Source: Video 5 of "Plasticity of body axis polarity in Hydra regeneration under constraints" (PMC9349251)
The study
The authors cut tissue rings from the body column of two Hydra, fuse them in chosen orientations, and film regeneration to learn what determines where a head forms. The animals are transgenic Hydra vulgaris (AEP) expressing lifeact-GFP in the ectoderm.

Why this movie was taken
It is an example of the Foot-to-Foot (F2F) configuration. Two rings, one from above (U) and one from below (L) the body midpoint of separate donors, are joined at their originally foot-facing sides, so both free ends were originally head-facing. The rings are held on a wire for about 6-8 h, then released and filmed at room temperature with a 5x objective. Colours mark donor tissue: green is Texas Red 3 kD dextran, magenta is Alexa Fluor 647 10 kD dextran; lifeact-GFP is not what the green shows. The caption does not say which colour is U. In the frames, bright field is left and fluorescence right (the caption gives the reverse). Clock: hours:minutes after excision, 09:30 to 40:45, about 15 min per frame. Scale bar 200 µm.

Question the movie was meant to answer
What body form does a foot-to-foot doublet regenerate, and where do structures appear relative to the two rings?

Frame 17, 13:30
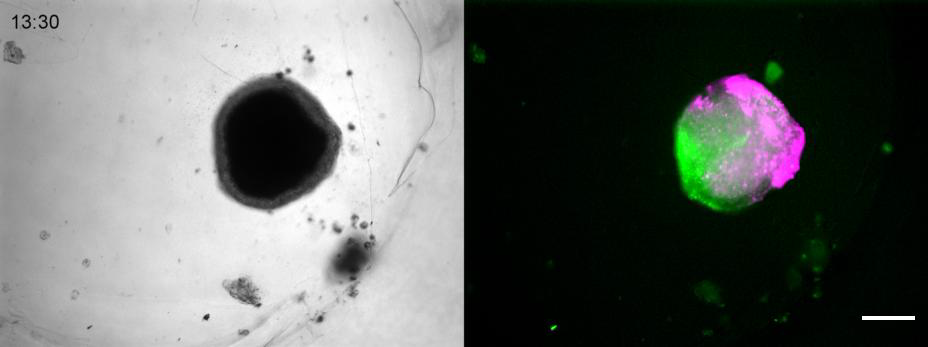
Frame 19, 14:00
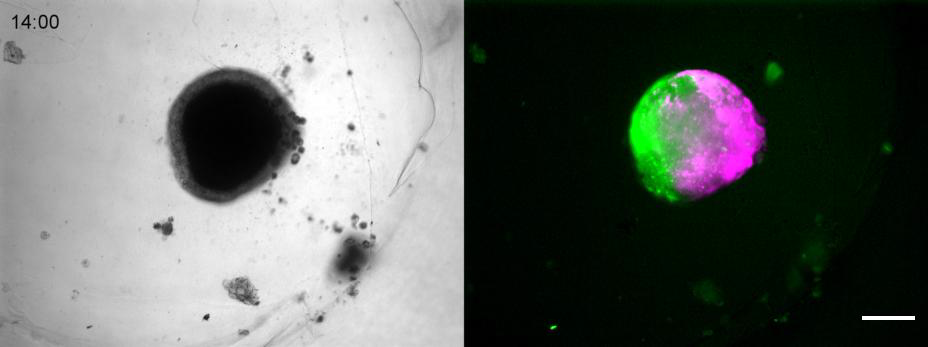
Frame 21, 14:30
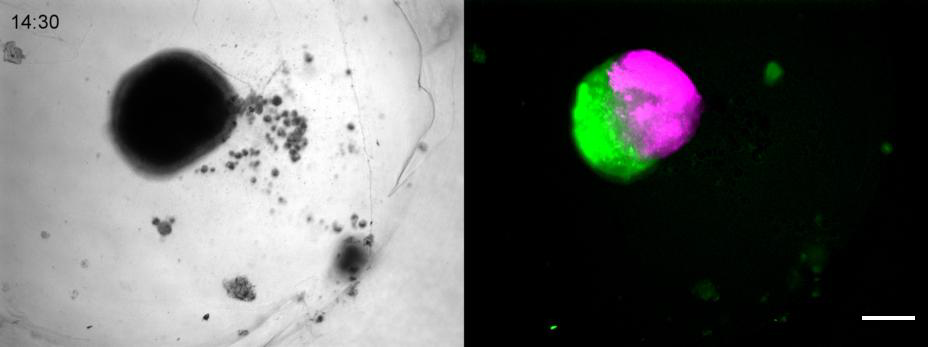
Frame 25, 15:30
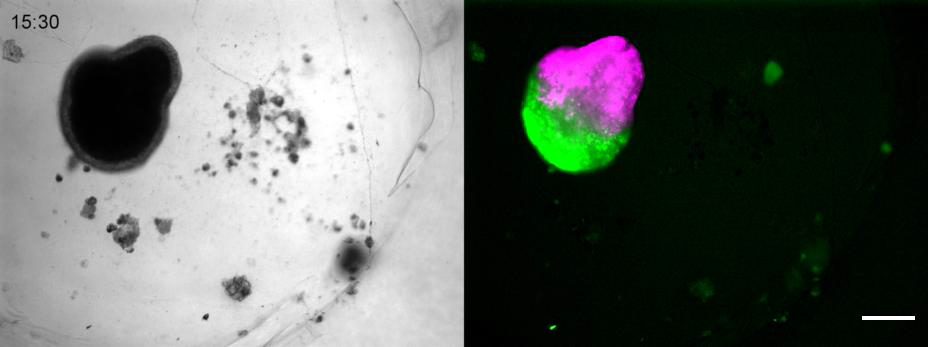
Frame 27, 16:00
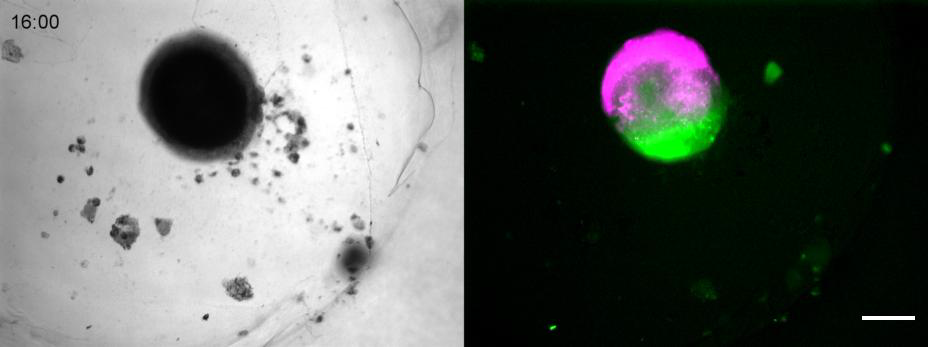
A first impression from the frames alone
The future head half is the half that points, bulges and narrows, about 18 h before the first lasting nub. Seen: almost every asymmetric deformation draws out the Alexa 647 half while the Texas Red half stays broad. Examples are the corner at 13:30-13:45, lobes at 14:45 and 15:30, tapers at 18:30, 19:15 and 20:00, the top shape at 24:00 and the narrow tip at 29:30. The conspicuous release of bodies at 14:00-14:30 leaves from a blunt point on this same half, just before the 14:45 lobe. The lasting nub appears at this pole only at 32:15. Established: contraction of muscle processes can deform a closed Hydra epithelium unevenly, and strain concentrates where the wall is weak or fibres converge. Inference: the winning end may be mechanically distinct (softer, repeatedly strained, or a site of converging fibres) long before it is visibly a head, so early strain could mark or bias organizer position. Caution: rolling prevents proof that it is the same patch each time, shedding also occurred at the Texas Red pole, and U-derived tissue might simply have different tone.

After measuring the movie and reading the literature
Future head half narrows early, one doublet only
In one fused pair of Hydra rings, the half that later grew the head was repeatedly drawn out and narrowed from about 18 hours before a lasting bump appeared, but in three other single-headed doublets from the same paper any net narrowing was at the future foot end, so narrowing by itself does not predict the head.

What cannot be shown comes first. Whether early strain marks or biases the organizer needs actin imaging, a tracked patch and more single-headed foot-to-foot (F2F) doublets. This movie has no actin signal, the body rolls, and no second single-headed F2F movie is supplied. The available cross-check came out against a general rule: future-head narrowing in 0 of 3 other single-headed doublets.

The observation itself is real in one animal. A foot-to-foot doublet has two formerly head-facing ends. Here the magenta end wins: processes mark it late, and the caption places the head on the upper-donor (U) side. The outline is symmetric in frames 1-16. In frames 17-91, 38 of 66 usable frames taper toward magenta and none toward green; the rest are near symmetric. Bright-field masks agree on the side, with none toward green after frame 16. They do not show the bias growing before frame 92, so I make no such claim. A high fluorescence threshold reverses frames 17-45 (5 versus 14). Maximum curvature is on magenta in only 29 of 66 frames, so the half tapers but is not measurably sharper. Bodies left its blunt end at 14:00-14:30, but shed material also lay beside green, and projected area does not show a rupture.

Elsewhere the pattern differs. In Video 3 the future foot tapers in 17-18 of 19-20 frames before tentacles, as Fig. 2C also shows. Video 2 is mixed, then foot-narrow; Video 4 is weakly foot-narrow. Foot tapering is ordinary peduncle shape (established knowledge). None of these three is F2F, so a rule limited to competing oral ends is neither shown nor excluded. In two-headed Video 6 the narrower half also made a head, which tests nothing. Upper-donor identity coincides with head side in 36 of 36 animals, so tissue difference and head fate cannot be separated.

The source paper reports the outcome and asters at doublet ends; the passages read do not discuss early shape. The nearest known paper, PMC11925399, shows recurring stretch and rupture at the future head, more than at the future foot, from the onset in fragments, and proposes feedback to the organizer. PMC8872179 cautions that asters are not always predictive of heads.

My reading, at about 50%: a low-resolution instance of that known strain focusing at a head-competent end. Tissue identity without a patterning role (25%) and individual quirk (20%) remain serious rivals. What is left as new is one contrast, in one doublet, between two competing oral ends.

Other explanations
1. U-ring identity (different tone, size or stiffness) with no role in placing the head, about 25%. For: heads were on the U side in 36 of 36 single-headed F2F doublets, so any U/L difference coincides with head side. Against: nothing in this movie; not separable here.

2. Shape quirk of this animal (irregular closure, damage from the wire), head side coincidental, about 20%. For: n = 1; head-side narrowing in 0 of 3 other single-headed doublets; lobes vary in shape. Against: the same half throughout the usable frames 17-91 (38 v 0).

3. Segmentation, halo or rolling artefact, about 5%. For: threshold 140 reverses frames 17-45 (5 v 14). Against: bright-field masks agree at three thresholds; visible lobes in frames 22, 25, 28, 37, 40, 43, 59 and 81; skew does not correlate with colour-centroid separation (rho -0.05).

4. Narrowing as a general predictor of the head: rejected. Video 3, frames 16-36: 17-18 of 19-20 frames narrow at the future foot, 0 at the head.

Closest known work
- Nearest, PMC11925399 (opened, passages), Maroudas-Sacks et al. 2025. Same: the future head region repeatedly stretches and ruptures from the onset of regeneration, more than the future foot, with a proposed strain-organizer feedback. Differs: tissue fragments with cell-level actin imaging, head versus foot ends. Left as new: only that, in one F2F doublet, the winning one of two formerly head-facing ends was the drawn-out one.
- PMC9349251 (opened), the source: same sample and outcome, no early shape reading found.
- PMC8872179 (opened, passages): head/foot asymmetry in actin dynamics long before morphology in strips; asters not always predictive of heads.
- PMC8664257 (abstract only): stretching during inflation is important for the head organizer and Wnt3.
- PMC11740953 (abstract only): actin defects organise stresses and are associated with extra heads under compression.

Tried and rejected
- General head predictor: rejected. Video 3 narrows at the future foot (frames 1-15: 5-6 foot-narrow frames v 0-1; frames 16-36: 17-18 of 19-20 v 0). Video 2 has no consistent bias in frames 1-80 (bright field 41-80: 12-14 head-narrow v 8-13 foot-narrow; fluorescence 3 v 7), then narrows at the foot in frames 81-120 (24-27 v 1-2 of 40). Video 4 is only weakly foot-narrow in frames 17-40 (3-6 v 0-1 per window).
- Video 6: magenta narrower in frames 17-34 (5-8 of 12-13 v 0-1), but both halves made heads, and which head came first is not clear to me from the frames. I withdraw the earlier statement that the narrower half was the later one.
- Peak curvature: shows no magenta excess (29 of 66).
- Steady growth of the bias before the nub: withdrawn; bright field does not show it.
- Shedding only from the future head half: rejected.
- Foreshortening by rolling: not supported (rho -0.05).
- Duplicated frames: none found (minimum frame difference 2.7).
- Doubt that the magenta end is a head: side processes in frames 113-126, the caption and Fig. 3D support it.

